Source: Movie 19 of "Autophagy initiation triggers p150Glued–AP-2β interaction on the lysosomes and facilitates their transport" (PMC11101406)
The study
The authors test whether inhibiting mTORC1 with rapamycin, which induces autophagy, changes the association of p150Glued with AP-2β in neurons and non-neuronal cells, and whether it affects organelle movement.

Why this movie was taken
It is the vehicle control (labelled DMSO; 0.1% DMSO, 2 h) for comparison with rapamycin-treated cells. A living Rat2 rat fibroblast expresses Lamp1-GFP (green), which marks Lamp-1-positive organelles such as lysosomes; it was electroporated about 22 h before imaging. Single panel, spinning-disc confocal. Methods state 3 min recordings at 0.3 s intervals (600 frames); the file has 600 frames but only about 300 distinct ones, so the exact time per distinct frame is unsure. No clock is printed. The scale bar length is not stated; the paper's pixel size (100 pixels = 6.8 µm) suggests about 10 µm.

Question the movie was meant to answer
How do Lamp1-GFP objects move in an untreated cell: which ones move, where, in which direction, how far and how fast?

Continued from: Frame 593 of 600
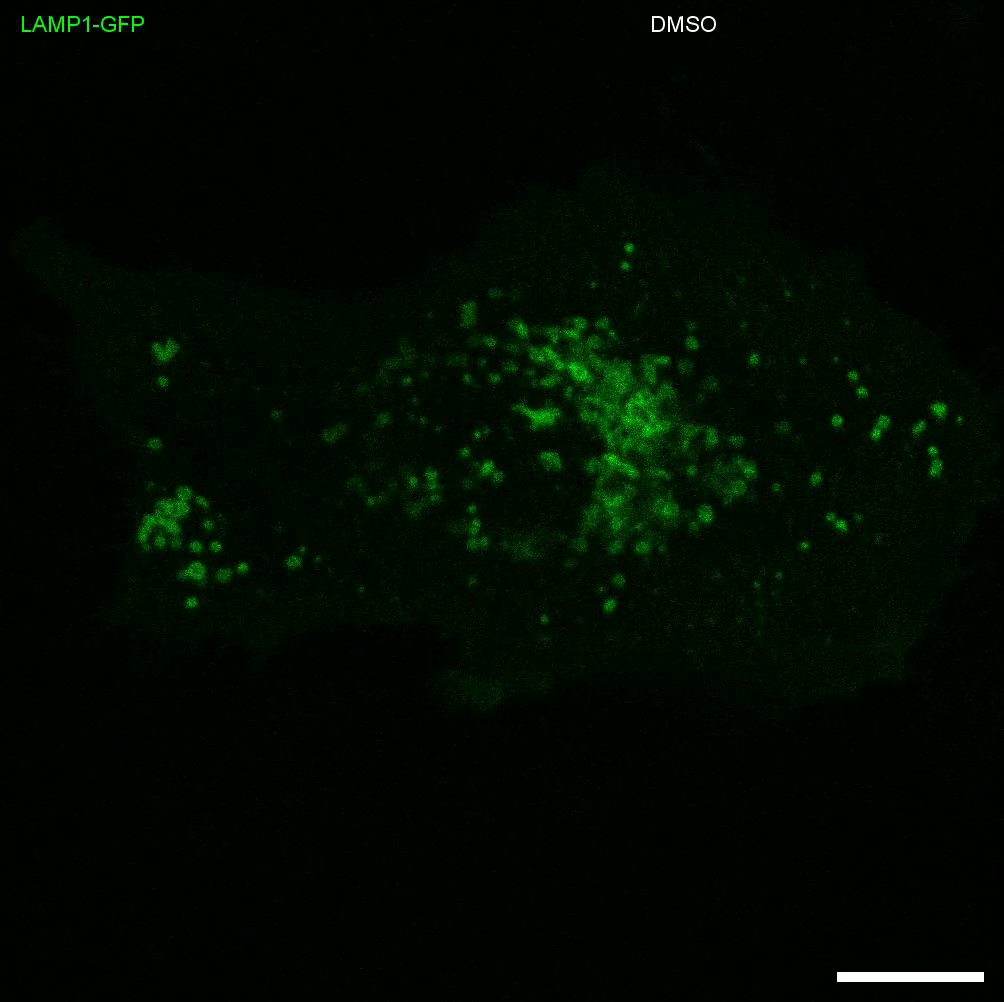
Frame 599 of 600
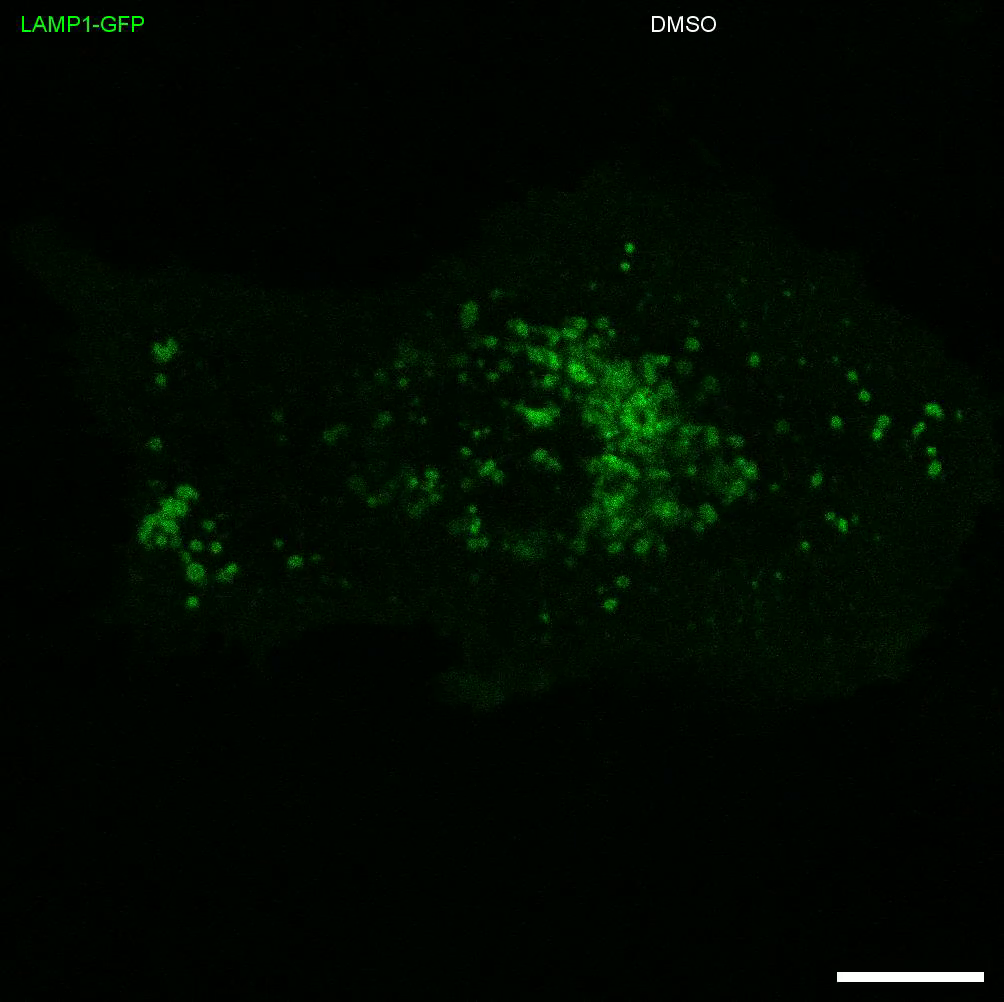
The fibroblast's lysosomes and late endosomes barely redistribute in these last 1–2 s, so most are paused, probably tethered, crowded or held by opposed motors. The juxtanuclear Lamp1-GFP pool stays put and near-end bodies shift less than about 0.5 µm.

The exceptions are at the far end. The outward member of the former travelling pair closes a gap of about 1 µm on a body below the corner group, and the two form one elongated structure, so it has left one partner and met another; this could be contact or early docking. Its old partner stays where it was. A small body inward of them appears to move more than 1 µm outward, as kinesin could drive, but it is faint and its identity is uncertain. The marginal groups show almost no further inward drift, so retraction is slow or paused at this moment.

In this DMSO-treated cell, then, a few organelles at any time make two-way runs, mostly of 1–3 µm and occasionally 6–7 µm, while most hold position and the central reserve persists.

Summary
This fibroblast keeps most Lamp1-GFP lysosomes and late endosomes in a juxtanuclear pool, probably around the centrosome, and exchanges a few with a sparse periphery. Known motors explain the pattern: dynein–dynactin carries organelles inward and kinesins outward, while tethering, crowding or opposed motors probably hold the rest. Consecutive frames all differ, and a running organelle advances in every one, so the stated 0.3 s interval fits and the movie spans about 3 min.

Up to frame 201 (60 s), single organelles paused, ran mostly 1–4 µm either way, touched and parted; one reversed and ran about 6.5 µm below the pool. Between frames 237 and 295 (71–88 s), one travelled about 6.3 µm into the pool from the near end. By frame 351 (105 s), three had run 5–7 µm inward from the far end. From then to frame 593 (178 s), a group on the nucleus's far side moved inward, shed a member, reversed and separated. The far-end margin crept inward, then snapped back at about frames 475–509 (142–153 s), carrying its organelles; the corner group ended nearly 8 µm inward of its frame 351 position. Meanwhile the near-end margin advanced about 2 µm in places. The main pool stayed in place.

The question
The movie answers this largely. Most organelles, in the pool and near end, shifted about 1 µm or less; in 10 s windows only about 6–7% of trackable spots moved more than 1 µm net. Movers lay at the pool's margin, at the near end and, most often, between the nucleus and the far end. Runs went both ways, typically 1–4 µm; the longest were about 6–7 µm (frames 201, 295, 351). Sustained runs averaged roughly 0.4–1 µm/s and the fastest reached about 2 µm/s (frames 201, 351). Direction is unclear for runs passing alongside the pool (frames 145, 201, 399), and crowding hides movement inside it. From about frame 457, margin retraction inflates inward displacement at the far end, so those organelles should be left out of a transport comparison. One cell, without motor labels, cannot show rapamycin's effect.

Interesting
First, the far-end margin retracted abruptly, 3.5–4 µm in about 5 s at its middle, leaving thin strands and a fixed upper corner, while the end nearer the organelle cluster spread. This looks like a migrating cell losing rear adhesions, with cytoplasm recoiling and mimicking dynein transport. I am confident of the retraction and shared motion, less of the cause. Imaging paxillin, microtubules and a membrane marker together, then inhibiting myosin II, would test this.

Second, organelles joined, travelled together, swivelled, reversed and separated, and one then met a new partner (frames 351–599). Flexible tethers or kiss-and-run contacts, both known between late endosomes and lysosomes (PMC8186482), could allow this. I am moderately confident that stable fusion did not occur. Two differently coloured lumenal dextrans would reveal content exchange, and super-resolution imaging the contact.

Third, rods and apparent tubules at the pool's margin lasted for variable times, then shortened or divided (frames 59–237, 399, 457). They could be motor-drawn membrane leading to fission, but lined-up organelles remain possible, so my confidence is low. Faster super-resolution imaging with labelled microtubules, plus acute kinesin or dynein inhibition, could distinguish them.

